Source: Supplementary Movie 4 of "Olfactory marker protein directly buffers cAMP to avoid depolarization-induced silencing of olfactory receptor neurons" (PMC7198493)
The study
The authors ask what OMP, a protein of mature olfactory receptor neurons, does in these cells. They record firing from neurons in 300 µm slices of olfactory epithelium from newborn mice (P0-4) with one or no working copy of OMP, during odour, cAMP or mechanical stimulation.

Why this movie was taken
To show the mechanical stimulus on the slice. Bath solution is puffed at 40 psi from a puffer pipette (tip about 20 µm) about 1000 µm from the recording site; a companion movie uses 20 psi. In the matching experiments, puffs lasted 200 ms at 2 Hz for 20 s, at 36 °C. Single greyscale panel, apparently transmitted light, with no fluorescent marker, labels, clock or scale bar. The text cites it beside neurons with one OMP copy, but the genotype is not stated for the movie. Firing was recorded with a loose-patch pipette; no label identifies it in the frames. Frame interval and puff onset are not given.

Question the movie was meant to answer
What, if anything, happens visibly to the slice and its surroundings when solution is puffed at 40 psi?

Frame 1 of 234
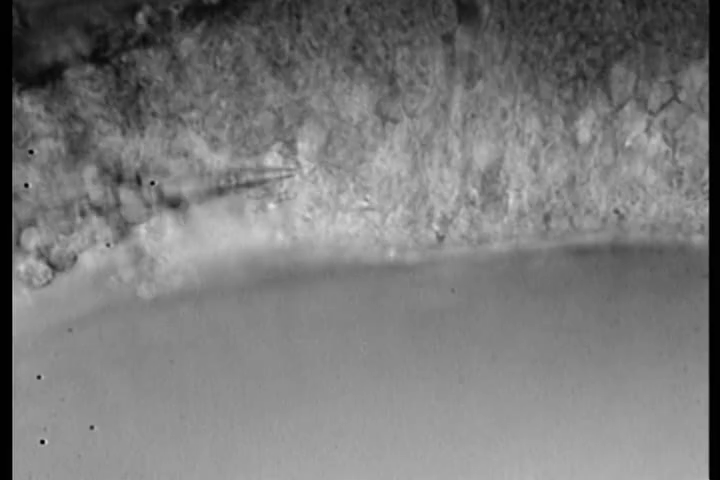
The olfactory epithelium in this newborn mouse slice packs receptor neurons, supporting cells and basal progenitors into one pseudostratified sheet. Each neuron normally sends a dendrite to the apical surface, where a ciliated knob meets the nasal lumen, and an axon from its basal side toward the olfactory bulb. Odorant receptors in the cilia drive adenylyl cyclase through Golf; cAMP then opens cyclic nucleotide-gated channels, a calcium-activated chloride current adds depolarisation, and the soma fires. In other work, many of these neurons also respond to pressure through the same cAMP pathway, so a fluid puff can probe whether mechanical force alters firing and whether OMP matters.

Here the dense, finely textured cell layer ends in a smooth border against cell-free bath, probably the apical face; its cilia are not resolved. A tapered pipette ends among the cells, most likely the loose-patch electrode at a neuron's soma, since the puffer should lie about 1000 µm away. Rounded cells along the border on the pipette-shaft side may have been loosened by slicing. The tissue looks intact around the tip, giving a reference position for the pipette and border. One still cannot show whether flow has begun, and firing is invisible in unlabelled transmitted light.

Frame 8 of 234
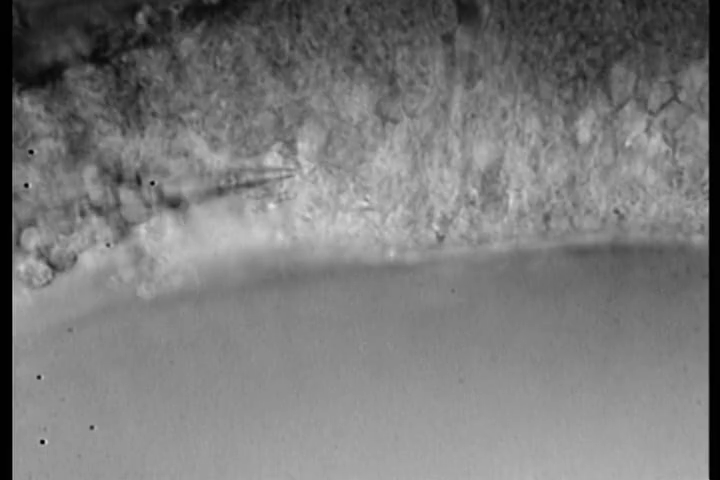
The epithelium holds still over these frames: the cells around the pipette tip, the apical border and the rounded cells beside it all keep their positions. No force large enough to bend or shift the sheet is reaching it. Either the puffing has not begun, or its flow is too weak here to move tissue anchored by cell junctions and the underlying lamina propria. The cell-free bath cannot settle this, because its few dark specks stay fixed and are probably on the optics, so they would not report flow.

The unmoved pipette and tissue provide a short baseline for judging later displacement. Stillness does not mean the neurons are silent. In other work, unstimulated receptor neurons fire spontaneously, driven largely by basal odorant-receptor activity and the cAMP it produces, and cilia could be deflected below what is resolved here.

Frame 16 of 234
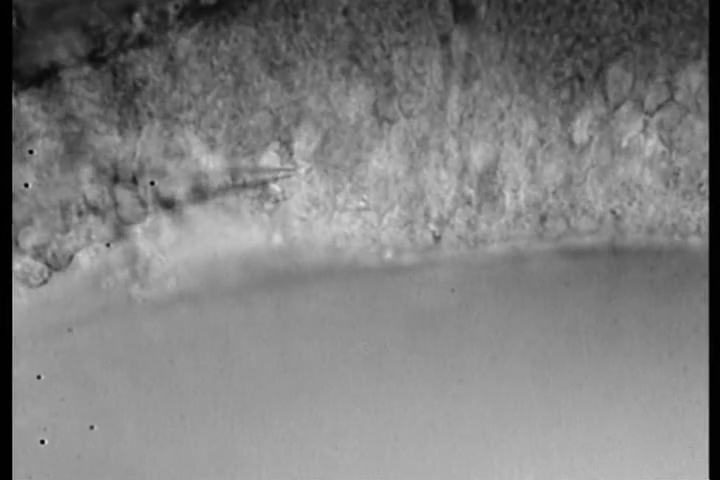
The first visible puff reaches the slice and displaces the whole epithelium. At frame 10 the cell outlines dissolve across the sheet while the pipette tip stays sharp, so the tissue has moved largely out of the focal plane; refocusing the objective would have blurred both. Outlines begin to return at frame 11 and most are back in focus by frame 12, as expected of an elastic tissue tied together by junctions and lamina propria.

The return is incomplete. At frame 12 the cells sit about a quarter of a cell's width toward the pipette-shaft side, and they are still creeping back at frame 16, by when the offset has halved. At the loosened edge, a dark body beyond the clump shows briefly at frames 11–12, and a dark, rounded, probably cell-sized body, not evident before, now lies against the pipette shaft and stays, so the jolt has probably worked a weakly held cell or fragment into view.

The force acts on somata and dendrites as well as, presumably, cilia, and tissue moving against a still pipette could strain the loose patch. In other work pressure raises cAMP in these neurons, but whether they fire here is not visible.

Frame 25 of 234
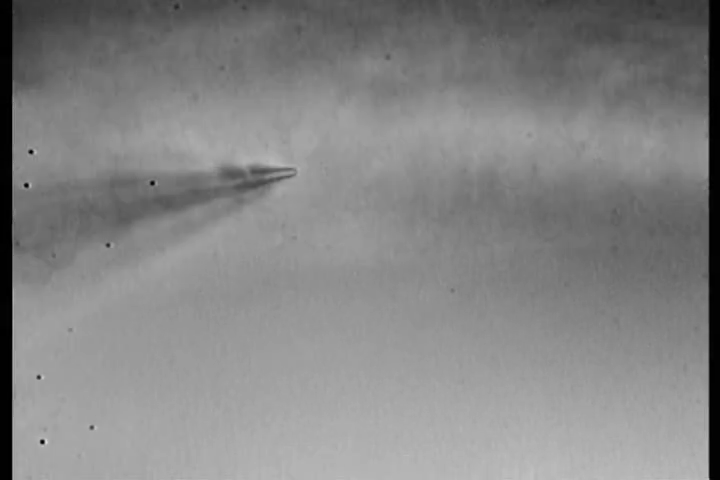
A second puff displaces the epithelium before it has fully returned from the first. From frame 17 to frame 24 the cells keep creeping back, but ever more slowly, and they end about a tenth of a cell's width short of their starting place. The sheet is therefore not purely elastic: a small strain relaxes slowly, in the tissue or in whatever holds the slice.

At frame 25 every cell outline has dissolved while the pipette tip is still sharp and in place, so the sheet has again left the focal plane. The blurred border also lies much farther toward the basal side, suggesting that flow pushes the tissue sideways as well as in depth, though defocus makes the distance uncertain.

The two displacements begin 15 frames apart, fitting repeated pulses; if they come at 2 Hz, that is 30 frames per second. Each pulse probably strains the whole neuron, beyond bending its cilia. No cell outline remains visible at the tip, so the recorded cell may separate from it; the contact itself cannot be seen.

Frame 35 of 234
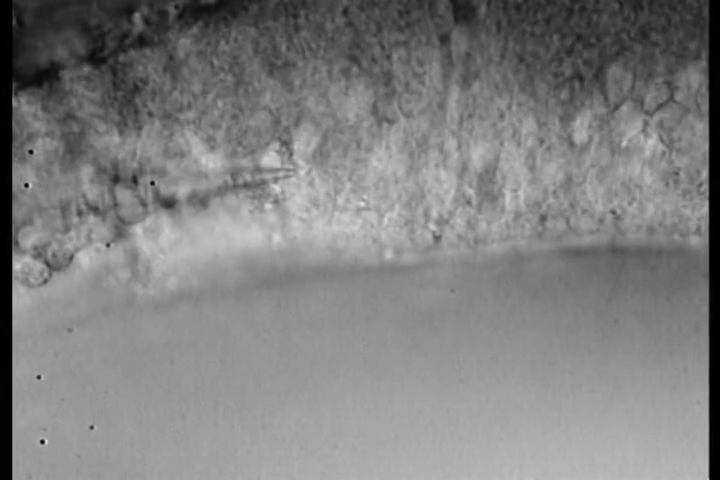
The epithelium springs back from the second puff, quickly at first and then slowly. By frame 27 most cells and the apical border are coming back into focus, with cells around the pipette tip, but they lie nearly a third of a cell's width toward the pipette-shaft side, slightly farther than after the first puff. The offset roughly halves by about frame 32, seven frames after onset, then shrinks more slowly to frame 35. The junctions, cytoskeleton and lamina propria that hold the sheet probably store the strain and pull it back, with a slower viscous part.

The loosened material is disturbed as well. A dark body beyond the edge clump shows at frames 26–27 and is gone from view by 28. The rounded body against the pipette shaft reappears farther toward the bath than before, darkens, then pales as it settles in a different depth.

The large displacement lasts two or three frames. If puffs are 200 ms at 2 Hz, flow would span about six frames, so the jolt may be the pulse's abrupt start, while the end of the fast relaxation roughly fits flow stopping; nothing here reports flow directly. Overlap with the tip does not show that the same neuron remains in patch contact.

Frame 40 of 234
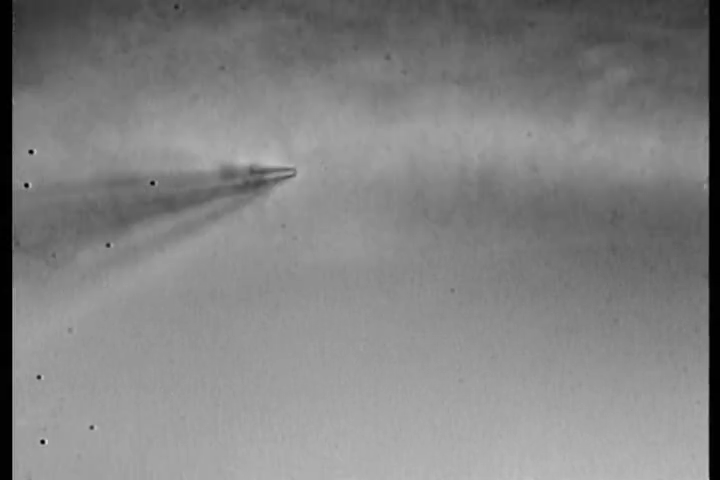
A third puff throws the epithelium out of place while it is still easing back from the second. From frame 36 to frame 39 the cells creep very slightly toward their starting place, ending about an eighth of a cell's width short, a little farther out than before the second puff, so residual strain is adding up. By frame 40 every outline has dissolved, meaning the sheet moves within one frame interval. Displacements at frames 10, 25 and 40 are exactly 15 frames apart, a regularly pulsed stimulus.

The pipette tip stays sharp and fixed, with no cell recognisable against it, while the blurred apical border again lies farther basally, near the level of the tip. This supports sideways as well as vertical movement. The dark region on the basal side blurs away too, so deeper tissue probably moves with the epithelium, and bending of the whole slice, or how it is held, may contribute to the recoil as much as cell junctions. For a recorded neuron, such a shift could strain or break the loose patch, so the stimulus probably reaches well beyond cilia.

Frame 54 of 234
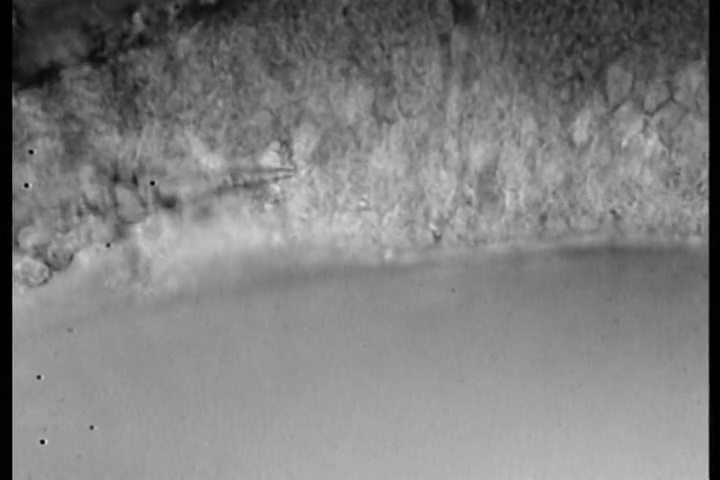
The epithelium recoils from the third puff along the same fast-then-slow course, but it returns a little less completely each time. By frame 42 the cells, the apical border and the deeper basal tissue are regaining focus, with cells again around the pipette tip, yet the sheet is offset toward the pipette-shaft side by about a third of a cell's width, more than at the same stage of the first two recoils. It eases back through frame 54 and still stops short of where it stood before this puff. No tear is visible, so the tissue or its mount is yielding slightly rather than failing.

The loosened apical edge changes more. At frame 42 a dark body lies beyond the clump and fades within a frame or so. The rounded, probably cell-sized body has left the pipette shaft and lies beside it, most of a cell's width nearer the bath; it blurs to a smudge and slips partly back toward the shaft, as a body held by few attachments would.

The strain is thus a brief jolt followed by a longer relaxation. In other work, cAMP-driven responses in these neurons build up and decay over hundreds of milliseconds, so any evoked firing could outlast the movement, but it cannot be seen here.

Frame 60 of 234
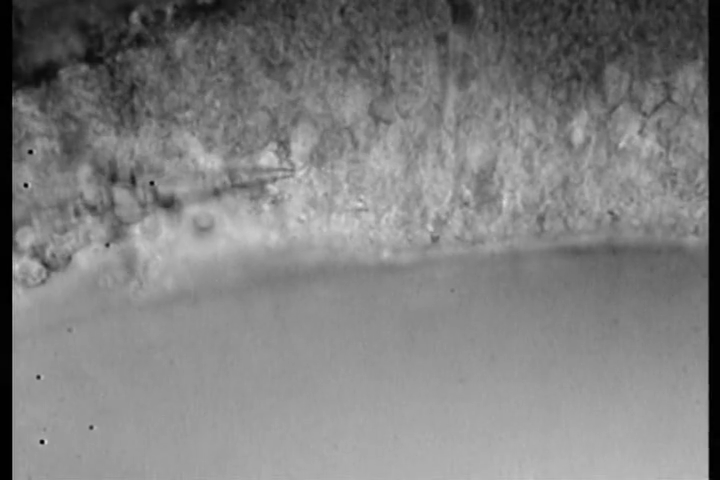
A fourth puff displaces the epithelium, and the well-anchored sheet again recoils. All cell outlines are lost at frame 55, 15 frames after the third displacement, which keeps the rhythm regular. With the tissue thrown clear, the pipette shaft and its open tip stand out with no recognisable cell attached.

The recoil has several speeds. At frame 56 the apical border is nearly back from its basal excursion while the cells are still blurred, and by frames 57–58 they are in focus, so the apical-basal return runs ahead of return in depth, probably because the slice is still flexing vertically. Movement along the sheet is slower: at frame 57 the cells still lie about a third of a cell's width toward the pipette-shaft side, and at frame 60 about a quarter.

The loosened edge behaves differently. A dark body there fades by frame 58, but the rounded, probably cell-sized body beside the shaft now lies clearly in the bath, most of a cell's width farther out than before this puff, and slips slightly away from the tip through frame 60. The jolts are probably prising a weakly held cell or fragment away from the edge.

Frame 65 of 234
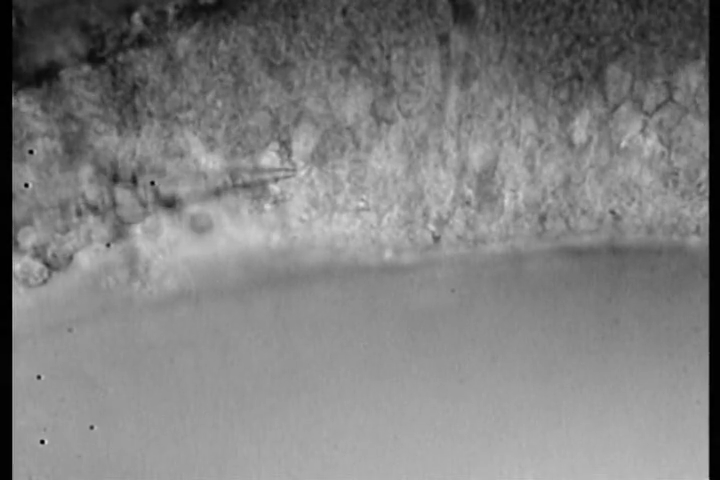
The epithelium is still relaxing between puffs: from frame 60 to frame 65 its cells and apical border keep slipping back from the pipette-shaft side, quickly until about frame 62 and then barely. This slow tail follows the fast recoil each time, as expected of a viscoelastic tissue or a slowly yielding slice mount. Focus around the pipette tip is steady by the end.

The rounded, probably cell-sized body beside the pipette shaft also changes. Its dark crescent softens into a dimmer, more even disc over these frames, and it slips very slightly farther from the tip and toward the tissue, most likely while moving through the focal plane. The sheet's own drift is in the same direction early on but of a different pattern, so the body moves partly by itself, as expected of a cell or fragment with few attachments left. A change in the body itself, such as swelling, is less likely because its outline stays about the same size.

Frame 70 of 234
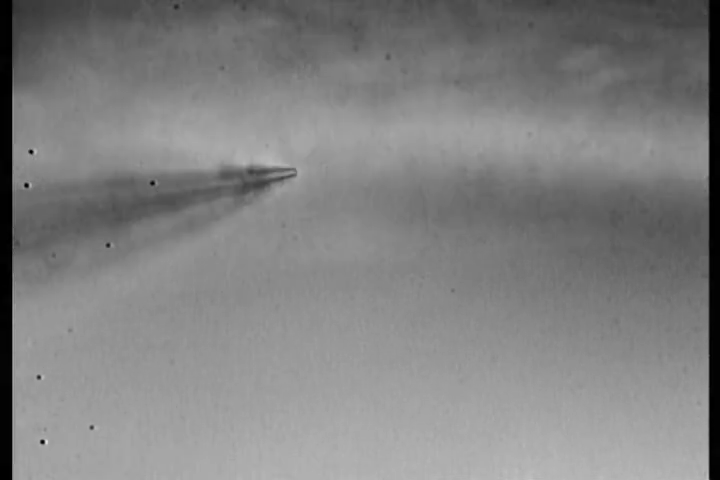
A fifth puff throws the epithelium out of place, again within one frame interval. From frame 65 to frame 69 the sheet eases back only marginally and comes to lie about a sixth of a cell's width short of its starting place, slightly farther out than before the fourth puff. At frame 70 all cell outlines are gone and the blurred border lies basally, near the level of the pipette tip, much as in the third and fourth puffs. The peak throw is thus similar each time, while the position the tissue settles in shifts a little with each pulse, so small residual strain accumulates in the slice or its anchorage.

Displacements at frames 10, 25, 40, 55 and 70 are evenly spaced. If delivered at 2 Hz, they imply 30 frames per second, so the tissue is displaced within roughly 35 ms, too fast for cells to move themselves.

The rounded body beside the shaft holds its position from frame 65 to 69. The tip again shows no recognisable attached cell, leaving continued patch contact doubtful.

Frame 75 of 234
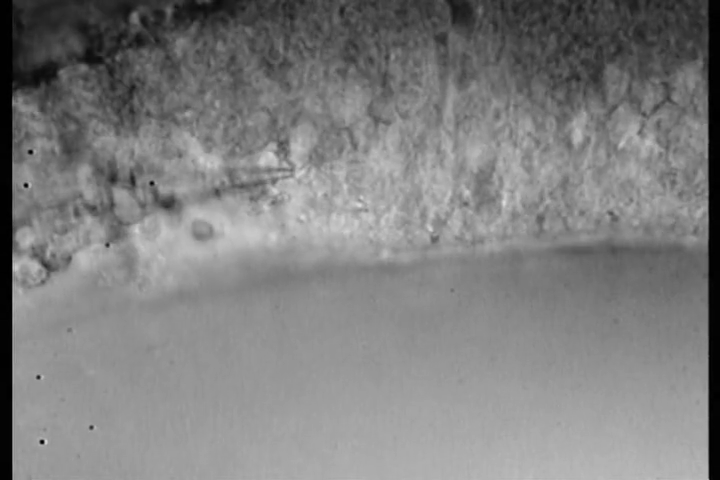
The epithelium recoils from the fifth puff as after the fourth, but less completely. The apical border is nearly back at frame 71 while the cells are still blurred, and by frames 72–73 the sheet is regaining focus. At frame 72 it is offset toward the pipette-shaft side by about two-fifths of a cell's width, against a quarter at the same stage of the first recoil, and it is still sliding back at frame 75. Five jolts have not visibly torn it, but they leave it progressively farther from its starting place and depth before the slow relaxation begins.

The loosened edge repeats its slower settling. A dark body beyond the clump is distinct at frame 71, blurs at 72 and is gone by 73. The rounded body beside the shaft reappears, slips outward to lie slightly deeper in the bath than after the fourth puff, and changes from a crescent to a fuller disc by frame 75. This repeated outward slip fits a tethered cell or fragment lagging behind the sheet better than simple sinking.

At frame 71 a faint line runs from the pipette tip into the sheet. It could be stretched membrane, or merely a cell edge at another depth, so patch contact remains unresolved.

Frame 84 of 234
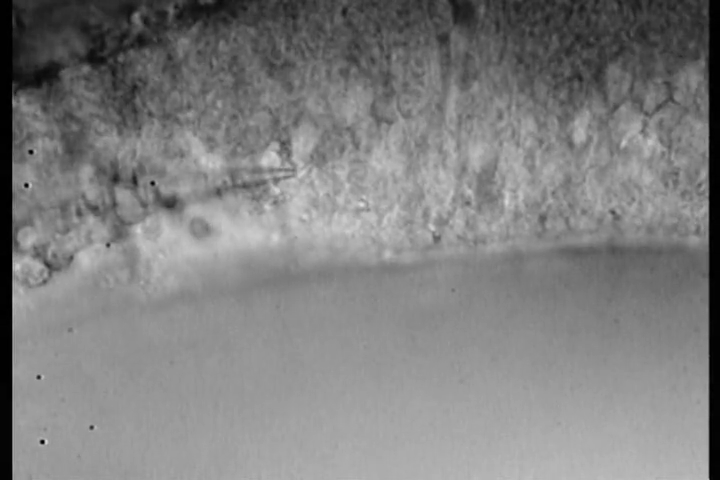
The epithelium spends this interval in slow relaxation: from frame 76 to about frame 78 its cells slide back noticeably from the pipette-shaft side, and then creep only slightly to frame 84, ending about a sixth of a cell's width short of where they began. No tear or spreading gap opens, so cell contacts and anchorage cope with the repeated loading, though with a little more residual offset than before the fifth puff. The next displacement has not arrived by frame 84, 14 frames after the fifth, which fits the established 15-frame rhythm.

The rounded, probably cell-sized body beside the shaft moves too. It slips marginally away from the tip and toward the tissue, and its outline softens slightly, as a loosely tethered cell or fragment drawn back toward the edge would.

This quiet period is mechanical only. In other work, cAMP and calcium in receptor neurons can outlast a brief stimulus, so ciliary signalling and firing may continue unseen while the tissue settles.

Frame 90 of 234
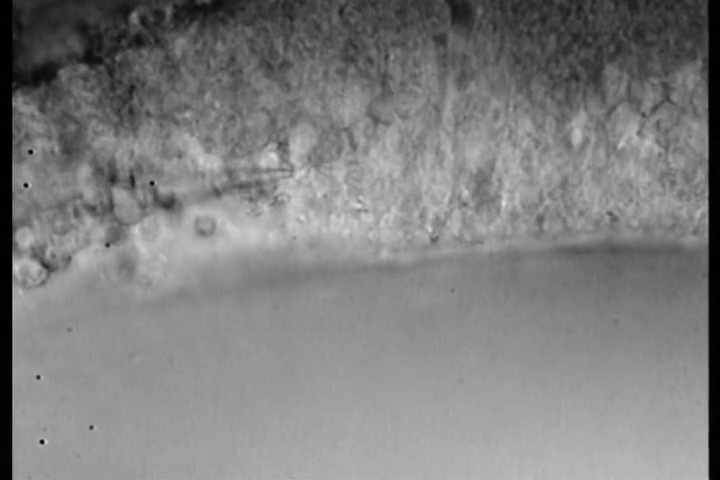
A sixth puff throws the epithelium out of place at frame 85, 15 frames after the fifth, and the sheet again springs back. Its blurred border lies basally, near the level of the pipette tip, so the peak throw looks unchanged. The recoil does not: at frame 87 the cells are offset toward the pipette-shaft side by about two-fifths of a cell's width, and their texture matches the starting view less well than at this stage of any earlier recoil. They sharpen by frames 88–89 and are still sliding back at frame 90. Repeated loading therefore leaves the slice progressively more displaced just after each jolt, without a visible tear.

The rounded body beside the shaft reappears slightly toward the tip, then slips outward and back toward its earlier site through frame 90. Retracing that path supports a slow tethered movement. A dark body beyond the loose clump also fades again.

The line from the tip returns at frames 86–88, now as the lower edge of a darker patch of cells, then softens. Its recurrence fits a tissue boundary passing through focus better than a stretched membrane strand, though the latter remains possible. No recognisable cell stays on the tip at peak displacement.

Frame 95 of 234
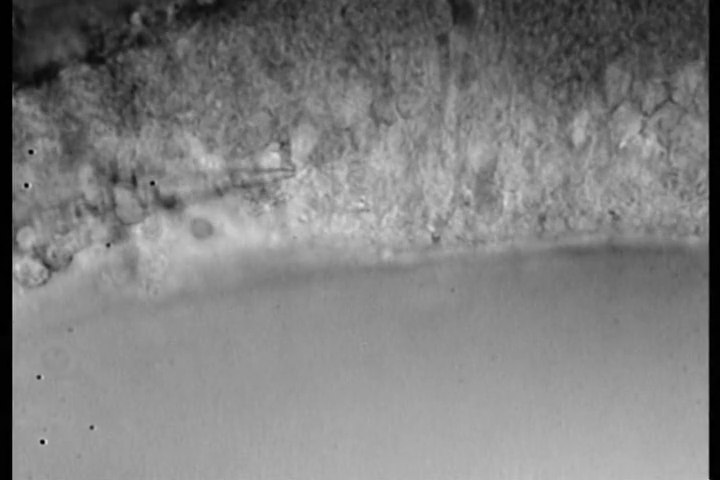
The epithelium keeps relaxing after the sixth puff. From frame 91 to frame 95 its cells slide back from the pipette-shaft side, slowing at about frame 93, and at frame 95 they remain about a fifth of a cell's width short of their starting place. Elastic recoil has largely run its course, and a slower viscous return of the tissue or its mount is under way, with no new gap.

The rounded body beside the shaft reaches its outermost position in the bath at about frame 92 and then begins to move back toward the tissue, while its ring-like outline fills into an even disc. That reversal favours a weakly tethered cell or fragment being drawn back, seen through changing focus, over swelling.

In the bath beyond the loose edge, a faint rounded body becomes discernible and looks ring-like by frames 93–95. It is probably an out-of-focus cell or fragment shed from damaged tissue, though its origin is not seen. It drifts along the tissue in the tip's direction, as does a smaller speck farther along, so slow bath flow probably carries both.

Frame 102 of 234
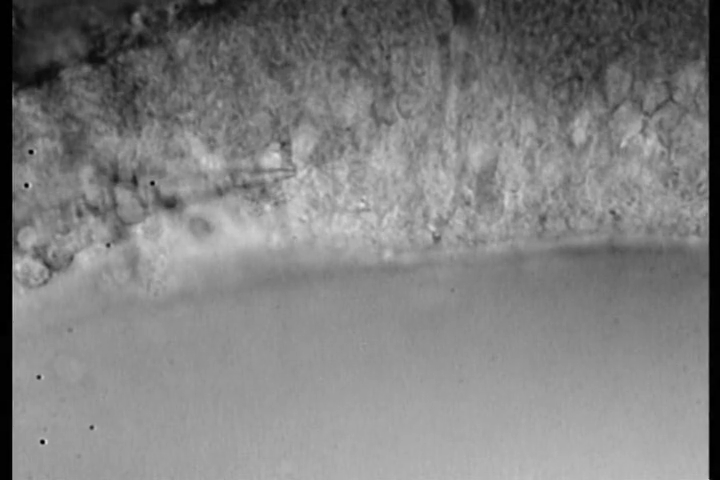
The seventh jolt, due at frame 100, does not come: at frame 102, 17 frames after the sixth, the cells, the apical border and the basal tissue have not been thrown. The earlier displacements were each 15 frames apart, so the pulse train has probably stopped or paused, although a late puff could look the same.

Undriven, the sheet does not oscillate. It creeps slowly back from the pipette-shaft side, by only a few hundredths of a cell's width over these frames, and some of its cells come into slightly sharper focus, so it is still shifting in depth as well. This suggests a heavily damped, viscoelastic tissue or mount.

The rounded body beside the shaft is also still moving, easing back toward the tissue as its disc pales. The faint ring in the bath drifts farther along the tissue and slightly away from it, turning into a small pale disc that is still discernible at frame 102. It is probably an unattached cell or fragment carried through focus by slow residual flow.

With the driven movement over, any persisting cAMP signalling or firing remains unseen.

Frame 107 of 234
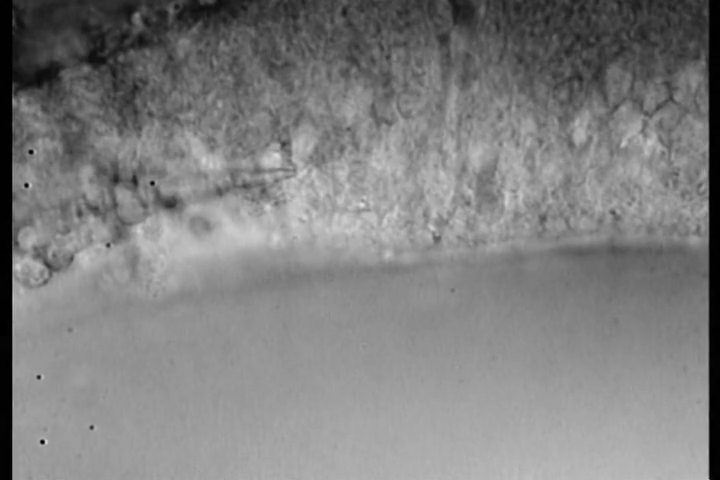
The epithelium is undisturbed for all five frames, now 22 frames after the sixth jolt, so a merely late seventh puff is less likely and a stopped or paused train more so. Cells at the pipette tip, the apical border and the basal tissue show no delayed gap; they creep back toward their starting place almost imperceptibly, still about a sixth of a cell's width short. The rounded body beside the shaft continues its slow return toward the tissue, so this weakly tethered cell or fragment has not finished relaxing. The pale disc in the bath shrinks to a soft spot near frame 106 and then merges with the background, probably leaving focus in slow residual flow.

If no more puffs follow, the tissue has taken six jolts here, against about 40 in a matching 20 s experiment at 2 Hz. The offset that grew over six pulses cannot show how cell contacts or a loose patch would fare over a full train. Receptor neurons may still be signalling, but a nearly still tissue cannot report it.

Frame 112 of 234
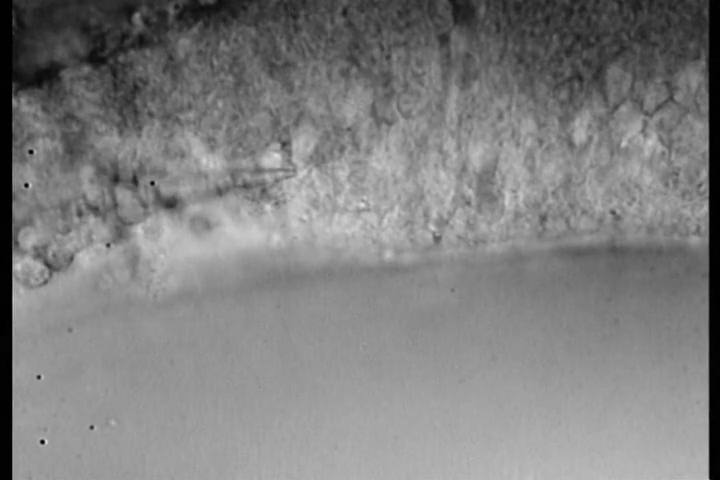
The epithelium stays free of jolts, now 27 frames after the sixth. Cells around the pipette tip, the apical border and the basal tissue show only a residual creep back from the pipette-shaft side, too small to see between neighbouring frames. The rounded body beside the shaft likewise edges toward the tissue and flattens slightly.

The surrounding fluid is probably not completely still. A small particle in the bath, well away from the loose edge, becomes discernible by about frames 108–109. It drifts along the tissue in the tip's direction and slightly away from it, turning from a dark smudge to a small bright spot by frame 112, probably as it passes through focus. It is probably a cell fragment or other debris, though its source is not seen. The earlier pale disc drifted the same way, so a slow bath current, from perfusion or left by the puffs, now seems likelier than sinking alone.

Such flow could contribute to the sheet's slow creep, but that is a guess. Whether it bends cilia, or whether neurons fire, remains unseen.

